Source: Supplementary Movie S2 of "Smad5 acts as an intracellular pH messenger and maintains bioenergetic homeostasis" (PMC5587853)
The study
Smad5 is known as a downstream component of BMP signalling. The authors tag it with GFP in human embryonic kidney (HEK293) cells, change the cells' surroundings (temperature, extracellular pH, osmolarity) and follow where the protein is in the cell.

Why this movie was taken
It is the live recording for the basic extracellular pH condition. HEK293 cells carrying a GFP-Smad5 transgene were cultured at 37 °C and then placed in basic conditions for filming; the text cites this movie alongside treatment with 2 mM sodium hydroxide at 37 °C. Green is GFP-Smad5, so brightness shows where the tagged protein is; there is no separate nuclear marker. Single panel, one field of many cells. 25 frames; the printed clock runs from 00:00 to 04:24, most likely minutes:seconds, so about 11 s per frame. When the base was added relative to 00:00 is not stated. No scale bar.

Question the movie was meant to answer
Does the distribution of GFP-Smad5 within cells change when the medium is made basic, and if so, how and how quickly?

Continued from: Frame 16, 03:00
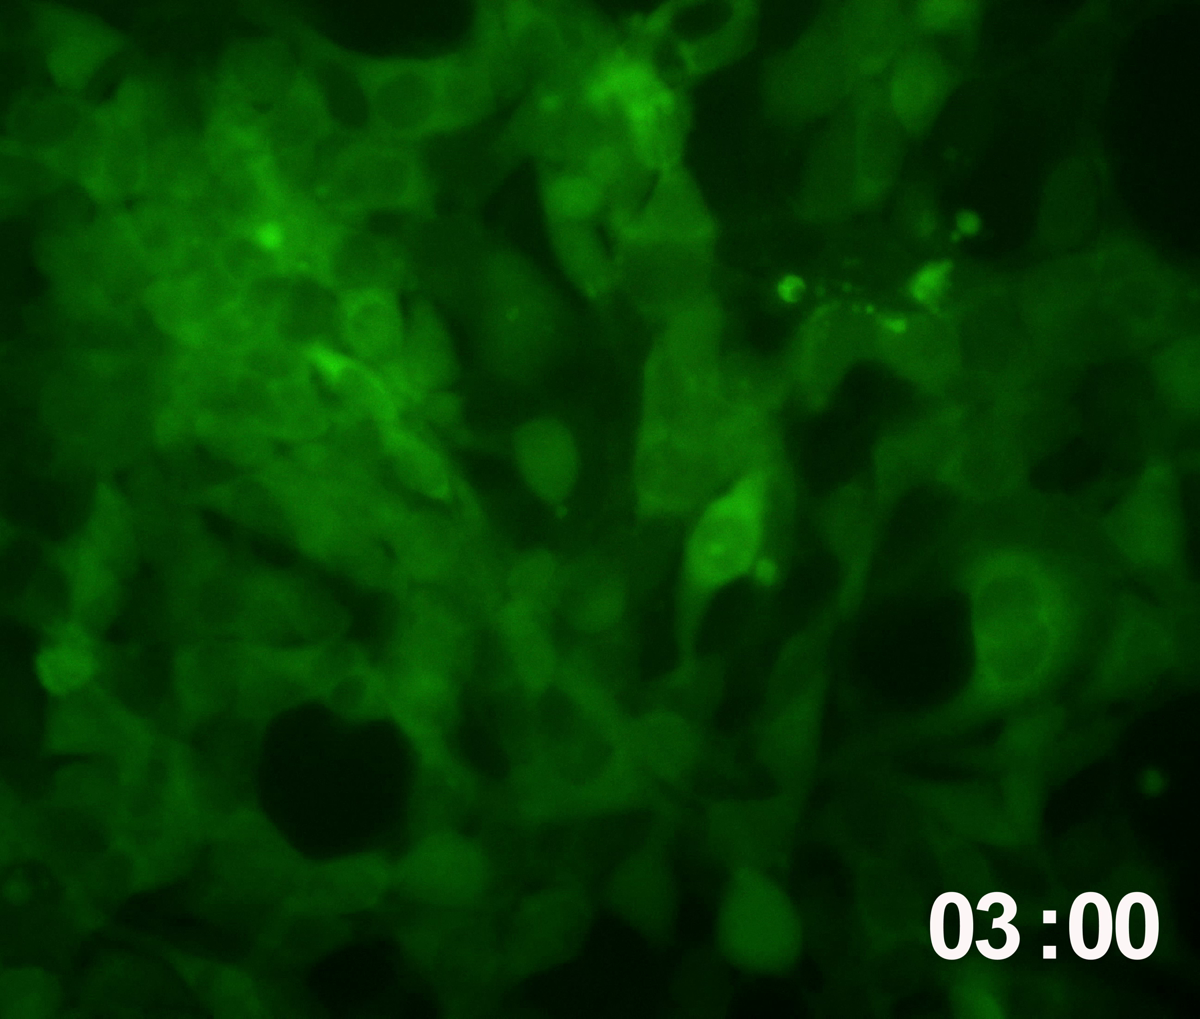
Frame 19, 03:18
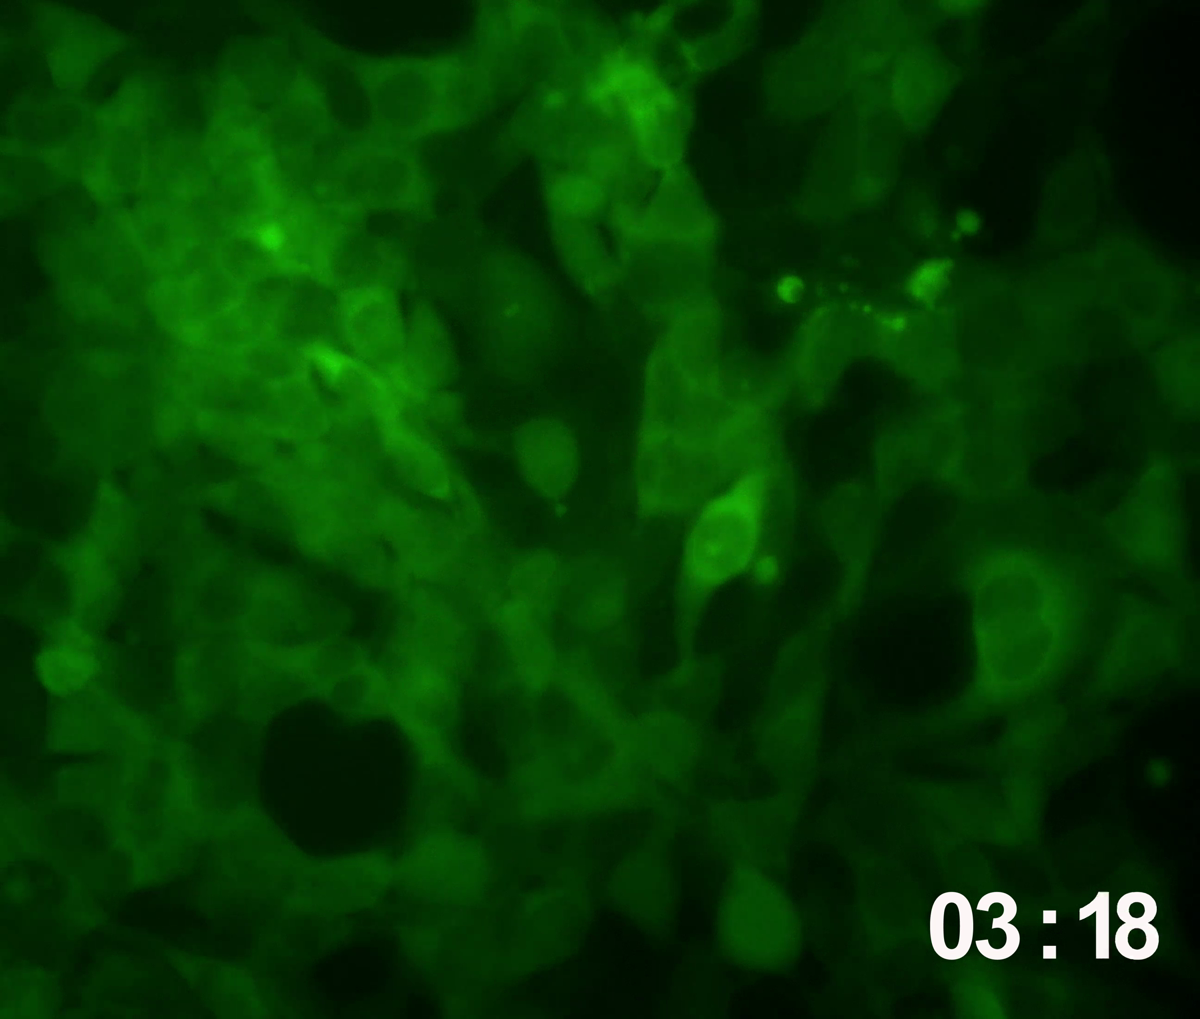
GFP-Smad5 keeps shifting its balance toward the cytoplasm, and the spindle-shaped cell, which lagged earlier, now clearly joins in: its nucleus is a better-defined dim oval inside a brighter cytoplasmic rim, with one small bright spot that was already present. In the large cell bordering a gap, the two dim lobes and the brighter notch between them are now distinct, consistent with a lobed nucleus or two abutting nuclei. Both lobes stand at about 0.8 of the cytoplasmic level, as expected if they exchange Smad5 with the same cytoplasm.

More faint nuclear ovals appear in the crowded sheet, but depletion remains partial and the isolated oval cell still fills evenly. Such unevenness could reflect differences in transport, retention or alkalinisation, or simply cell thickness, since cytoplasm above and below a nucleus masks its loss. Outlines hold, arguing against lysis. In the large cell the nuclear signal has fallen and the perinuclear signal has risen since the start, while the cell's total above background stays within about 15% of its starting value. That fits protein moving between compartments better than loss of protein or of light, without separating faster export from slower import or weaker retention.

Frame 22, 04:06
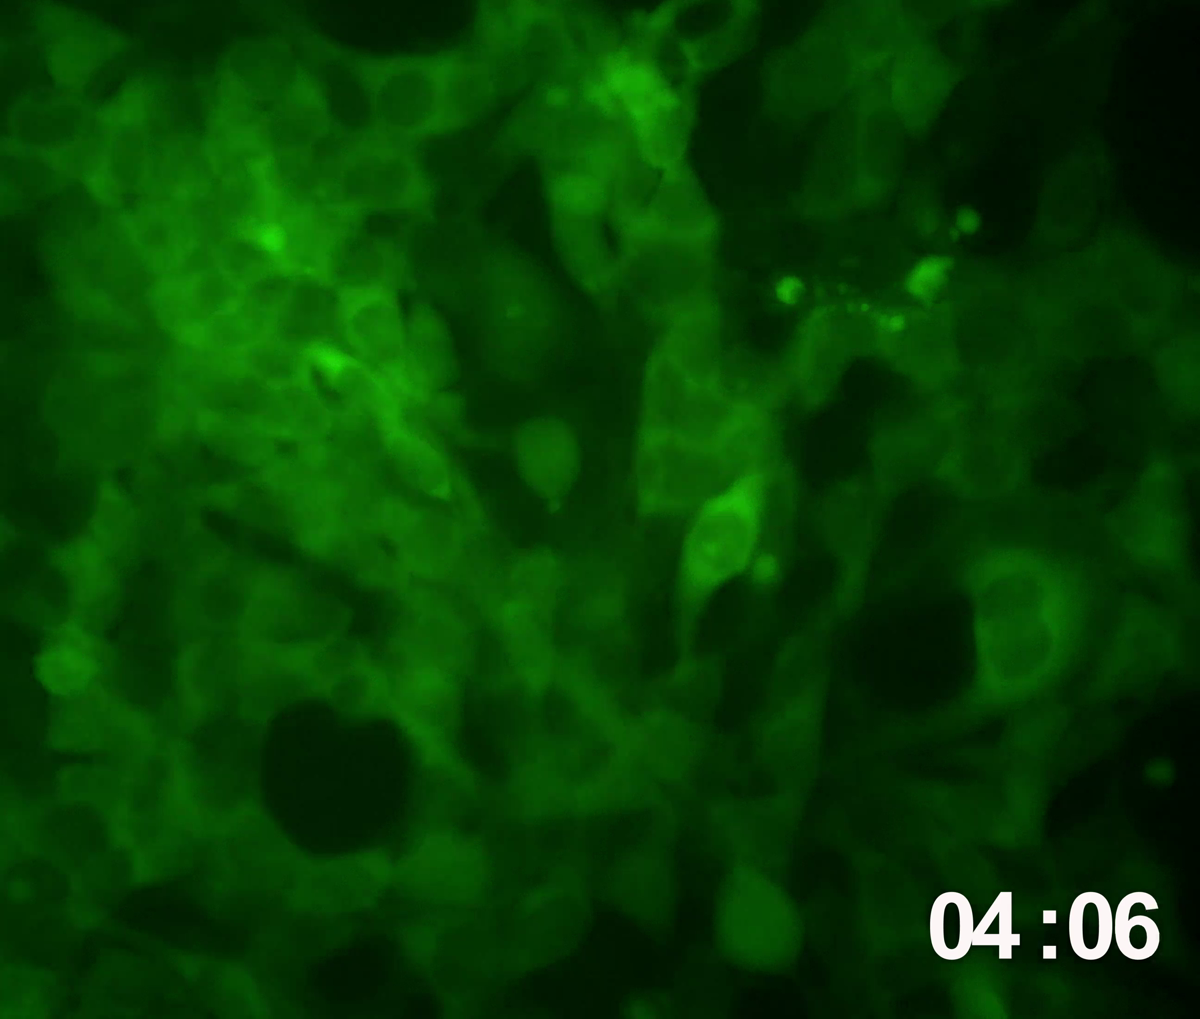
GFP-Smad5 continues to be lost from nuclei relative to cytoplasm, and the cells that can be followed keep moving in that direction. In the cell with the lobed nucleus, both dim lobes now stand out at about three quarters of the brightness of the surrounding collar, and a faint brighter band between them leans toward two abutting nuclei, though a deep fold remains possible. The cells just above the spindle-shaped cell now show dim areas, probably nuclei, separated by brighter cytoplasm, and nuclear outlines are clearer along the edge of the crowded sheet. The spindle-shaped cell also deepens its depletion, to slightly below 0.9, while the isolated oval cell remains evenly filled.

Cell-free gaps have brightened at 04:06, yet nuclear contrast persists, so clearing haze cannot explain it. Debris sharpness has hardly changed since 03:18, so a focal shift is not an obvious source of the further gain, though cells and debris may lie at different heights. Steady cell outlines suggest membranes and nuclear envelopes remain intact, so altered transport or retention, probably pH-driven, fits better than leakage.

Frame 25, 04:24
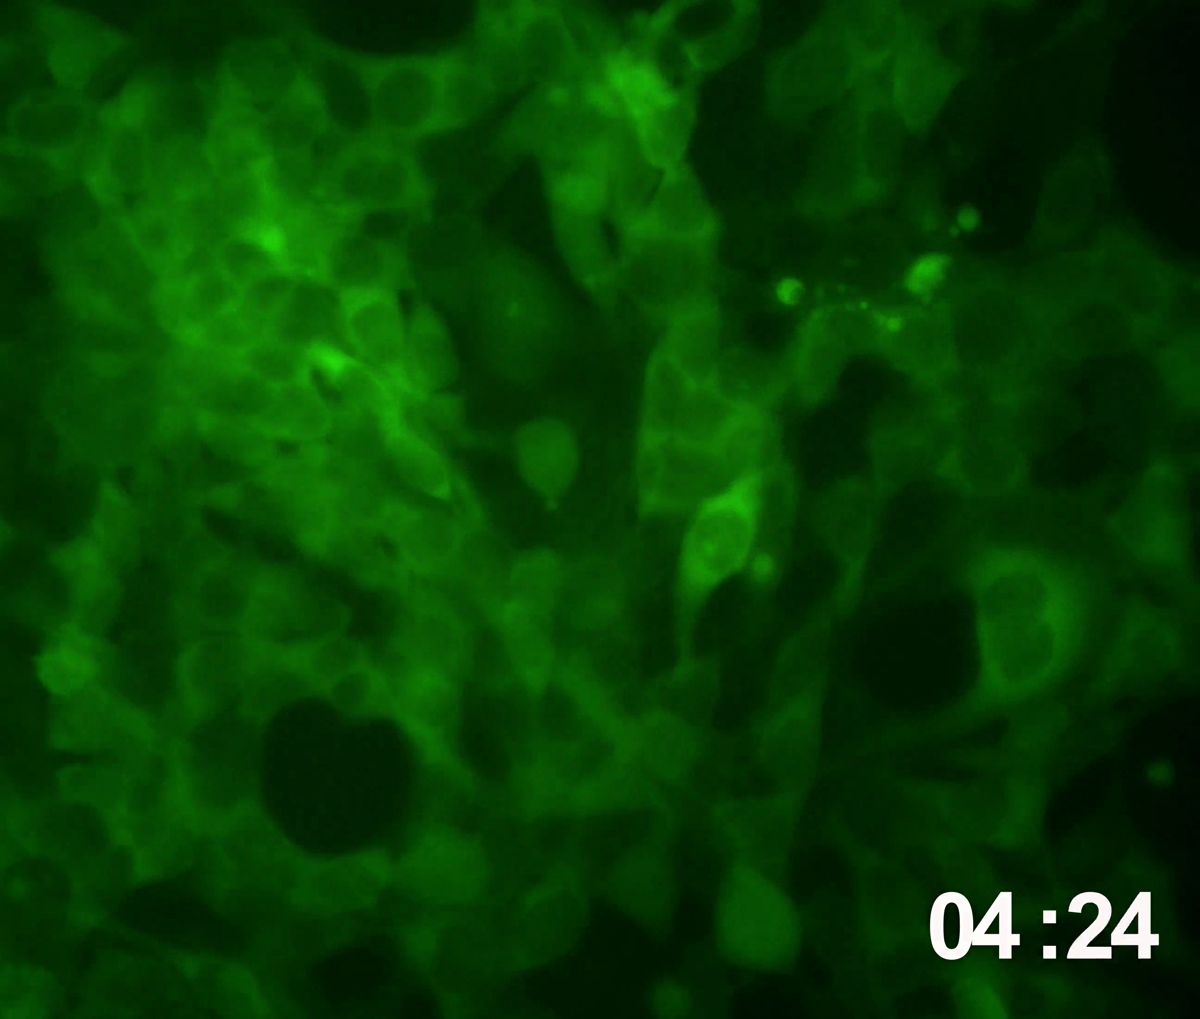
GFP-Smad5 ends the movie biased toward the cytoplasm in many cells. In the crowded sheet, more cells now show dim nuclear ovals ringed by brighter cytoplasm, as do the cells in the column above the spindle-shaped cell. Nuclear brightness relative to nearby cytoplasm has gone from about 1.25 to 0.7 in the large cell by the gap, from 1.2 to 0.8 in the spindle-shaped cell and from 1.3 to 0.75 in one ring-like cell of the sheet. Focus explains little of the later change, because debris is no crisper now than at 02:12 while nuclear contrast has kept growing.

In the large cell, a clear brighter band separates the two dim lobes, favouring two nuclei depleted alike. The isolated oval cell remains evenly filled, perhaps because its rounded thickness hides its nucleus, or because it responds less.

Intact outlines and partial depletion fit net export or weakened nuclear retention. In other work, cytosolic alkalinisation speeds Smad5's nuclear export (PMC12494554), and cytoplasmic Smad5 binds hexokinase 1 and raises glycolysis (PMC11585160), so the shift may link pH to metabolism. Without a pH readout or untreated control, this movie cannot prove the cause. Nor can it give the rate, because the clock steps by six and jumps from 24 to the next whole unit, as a seconds:frames playback code does.

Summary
Smad5 shuttles through nuclear pores, and import, export and retention set where it resides. In other work, BMP-driven phosphorylation takes it into the nucleus, while a rise in cytosolic pH speeds its export, sensed by charged clusters in its MH1 domain and independent of BMP signalling (PMC12494554). At 00:00, GFP-Smad5 fills most HEK293 cell bodies evenly or with a slight nuclear lean. A slow drift toward the cytoplasm begins in the large cell beside a gap by 00:24–01:12, and its nuclear and cytoplasmic signals are equal around 01:24–02:12. The spindle-shaped cell follows from 02:12, and several cells in the crowded sheet by 03:00–03:18. At 04:24 many cells show dim nuclei within brighter cytoplasm, although depletion is partial and the isolated oval cell stays evenly filled. In the large cell, nuclear signal falls as perinuclear signal rises and the total changes little, so protein is probably moving, not disappearing. Cell outlines persist, so lysis or gross volume change is unlikely. Faster export is the likeliest mechanism, but reduced import or weaker retention would look the same. In the cytoplasm, Smad5 is reported to bind hexokinase 1 and raise glycolysis (PMC11585160), which would give the move a metabolic purpose. Clock labels give order only, because they fit a seconds:frames playback code.

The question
The movie answers this partly. GFP-Smad5 distribution does change: nuclear brightness relative to nearby cytoplasm, after subtracting haze, falls from about 1.25 (00:00) to 0.7 (04:24) in the large cell and from 1.2 to 0.8 in the spindle-shaped cell, with 02:12–03:00 as the crossover. Focus sharpens mainly up to 02:12 and could have hidden an early nuclear deficit, but debris is equally sharp at 02:12 and 04:24 while the nuclear ratio keeps falling. The companion acidic and hypotonic recordings show the reverse, with nuclei becoming brighter than their surroundings, and cooling or hypertonic medium gives nuclear dimming, so the direction depends on the treatment. Without an untreated control, nuclear marker or pH readout, base still cannot be proved the cause. "How quickly" remains open: the change is gradual over the recording, but real elapsed time and the moment of base addition are unknown.

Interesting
First, cells respond unevenly: the large cell shifts early, the spindle-shaped cell later, and the isolated oval cell not visibly. They may differ in cytosolic pH, which varies even between neighbouring cells in mouse tissues (PMC12494554), or in transport capacity or reporter level, but thickness could hide depletion. Moderately sure of the difference, unsure of its cause; confocal imaging with a pH sensor and nuclear marker would test it.

Second, the large cell appears to hold two abutting nuclei that dim together (01:24–04:24). A shared cytoplasmic signal would coordinate them. Fairly sure of two lobes, less sure of separate nuclei; DNA and lamin labels, with transport measured in each nucleus, would resolve this.

Third, a small bright spot within the nuclear outline of the spindle-shaped cell is present from the first frame and stands out more as its surroundings dim. It might be a retained Smad5 pool, but an overlying vesicle or particle is equally plausible, so confidence is low. Confocal sections, photobleaching recovery and a GFP-only control would distinguish them.

